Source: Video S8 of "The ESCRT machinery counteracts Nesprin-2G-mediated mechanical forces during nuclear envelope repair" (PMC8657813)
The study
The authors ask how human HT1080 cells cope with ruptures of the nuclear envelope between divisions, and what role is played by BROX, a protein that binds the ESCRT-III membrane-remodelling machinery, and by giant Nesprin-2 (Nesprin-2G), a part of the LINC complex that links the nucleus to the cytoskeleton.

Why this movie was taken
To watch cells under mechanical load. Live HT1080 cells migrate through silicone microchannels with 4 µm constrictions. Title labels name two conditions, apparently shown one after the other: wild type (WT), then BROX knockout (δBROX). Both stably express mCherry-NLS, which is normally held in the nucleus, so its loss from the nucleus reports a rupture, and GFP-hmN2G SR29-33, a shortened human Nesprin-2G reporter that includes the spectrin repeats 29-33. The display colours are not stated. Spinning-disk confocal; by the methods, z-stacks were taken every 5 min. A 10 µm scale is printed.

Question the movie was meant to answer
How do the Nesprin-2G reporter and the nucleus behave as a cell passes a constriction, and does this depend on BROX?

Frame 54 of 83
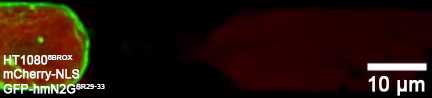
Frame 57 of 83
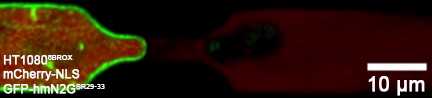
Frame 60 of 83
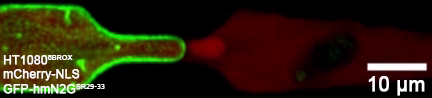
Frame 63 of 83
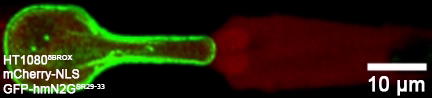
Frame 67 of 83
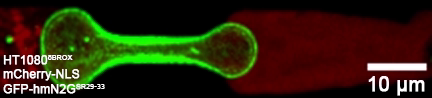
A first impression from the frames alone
Leading blebs hold more mCherry-NLS than the nucleus but show no mini-nesprin rim. Seen: at frame 60 a compact mCherry-NLS body ahead of the tip is brighter than both nucleus and cytoplasm, and two such lobes stand there at frame 63, while the mini-nesprin line passes unbroken behind them. Known: nuclear blebs tend to be poor in chromatin and lamin, and a leaking plume should disperse far faster than 5 min. Inference: these compartments have their own barrier and either keep or import cargo while the nucleus behind leaks, possibly made from membrane stripped of SUN anchors. The wild-type bleb, by contrast, lay beside a mini-nesprin strand. If nucleus and bleb were freely connected their levels should match, apart from volume taken up by chromatin, so the bleb may be partly sealed off from the nucleus.

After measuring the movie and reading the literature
Bright nuclear blebs fill, empty and refill
When one BROX-lacking cell squeezes through a narrow channel, its nucleus repeatedly pushes out bubbles rich in a nuclear marker protein and without a detectable coat of the Nesprin-2 reporter; each time a bubble empties the nucleus dims too, which suggests that the bubbles are open to the nucleus rather than sealed off.

First, what could not be tested: exchange by photobleaching, a general membrane marker, an unclipped green channel, and DNA in this cell. Claims about open necks and stripped membrane therefore remain inference.

The observation is real in one BROX-knockout cell. Bodies rich in mCherry-NLS stand ahead of the nuclear tip, about twice as bright as the nucleus at frames 60, 61 and 63, with no visible mini-nesprin outline. The reader missed that they come and go: a small lobe at 58, a trace at 59, a large one at 60-61, almost none at 62, two at 63 and none at 64, at 5 min per frame. The first lobe is no brighter than the nucleus.

The inference of a partial seal is weaker. In this cell the nucleus reads about 0.6 of cytoplasm after leakage, so an open, DNA-free bleb should be 1.6-1.8 times brighter; measured 1.6-2.0. The same test came out partly against me in three sister cells, whose blebs are 10-25% brighter than predicted. Organelles in the cytoplasm, or incomplete equilibrium, could account for it. Brightness alone cannot decide.

Timing is more telling. I ran the missing test on the sister movies. In a C408S cell all six bleb losses coincide with nuclear dimming of 6-18%, and the nucleus brightens as the next bleb fills. With three losses in the knockout cell and one each in siCHMP7 and siBROX cells, dimming accompanies 11 of 11 measured losses in four cells. A sealed bleb should empty without draining the nucleus. Against this, the knockout nucleus also dims twice while a lobe is present, so there the link is not specific. Sister blebs hold little DNA. Emptying is seen; bursting and resealing are inferred.

The missing rim rests on one knockout cell. Green is zero in the lobes but also in cytoplasm, because the display is clipped. A rim above about a fifth of the tip rim should have shown; a weaker one could be hidden.

Nothing ties the blebs to BROX loss: they occur in wild-type, siCHMP7 and GFP-BROX cells too.

The paper partly shows this. Fig S1D has a C408S bleb bright at -5 min, lost at 0 and back at 5 min, and Figs S1J and S3C show blebs ahead of the tip; none is remarked in the passages I read. Fig 4H skips the knockout lobes. The nearest paper I opened already reports blebs rupturing repeatedly. What may be new is the fast cycle in a channel with step-like nuclear loss and recovery, and the rim-poor membrane.

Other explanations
1. Bleb partly sealed off, keeping or importing cargo (about 15%). For: sister blebs are brighter than simple exclusion predicts; ratio rises with time in the knockout; a dark line separates bleb and nucleus in C408S. Against: co-dimming in 11 of 11 measured losses. A line does not prove a seal; a narrow neck would be hidden.
2. Both bleb and nucleus rupture independently or through a shared leak elsewhere (about 8%). Not excluded at 5 min.
3. Membrane-free plume (about 4%). Against: round sharp outlines, two lobes, similar level across 60 and 61.
4. Vesicles or debris (about 3%). Against: micrometre-sized, re-form at the advancing tip.
5. Display artefact: rejected for red (110-120, not saturated, no green there); not rejected for a dim green rim.
6. BROX-specific feature: not supported. Blebs also occur in the wild-type cell (frames 16, 19), in siCHMP7 cells and briefly in a GFP-BROX WT cell. Repeated cycles were counted in 2 cells (knockout, C408S under siBROX) and at least two bleb episodes seen in one siCHMP7 cell; too few to compare genotypes.

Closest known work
Nearest opened: PMC13761373 (passages): NLS-GFP time-lapse, blebs form first and rupture repeatedly at the same bleb, over 70% of ruptures within 25 min of bleb formation. Same: bleb first, repeated rupture at one site. Differs: no channels in the passages read, mostly long-lived blebs, no nesprin.
The source paper PMC8657813 (opened) pictures blebs that empty and return in Fig S1D.
Not opened, abstract only: PMC11883270 (DNA in blebs about half); PMC12669966 (lamin B1 loss in ruptured blebs).
PMC4833568 (Denais 2016) could not be opened; from memory a likely precedent.
Left as possibly new: minute-scale filling and emptying in a channel with matching nuclear dimming and recovery, and a bleb without detectable mini-nesprin. Searches 28 and 38 gave no direct match, which is thin evidence.

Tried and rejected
Bleb brightness as proof of a barrier: rejected for the knockout cell; in sister cells exclusion alone under-predicts the brightness, so brightness decides neither way. BROX specificity: not supported. Automated lobe calls after frame 63 were edge pixels and were dropped. In a check the search window reaches into the nucleus, so bleb presence was taken from the images, not from its maximum; siBROX maxima at 111-113 are probably small red puncta and were not used.

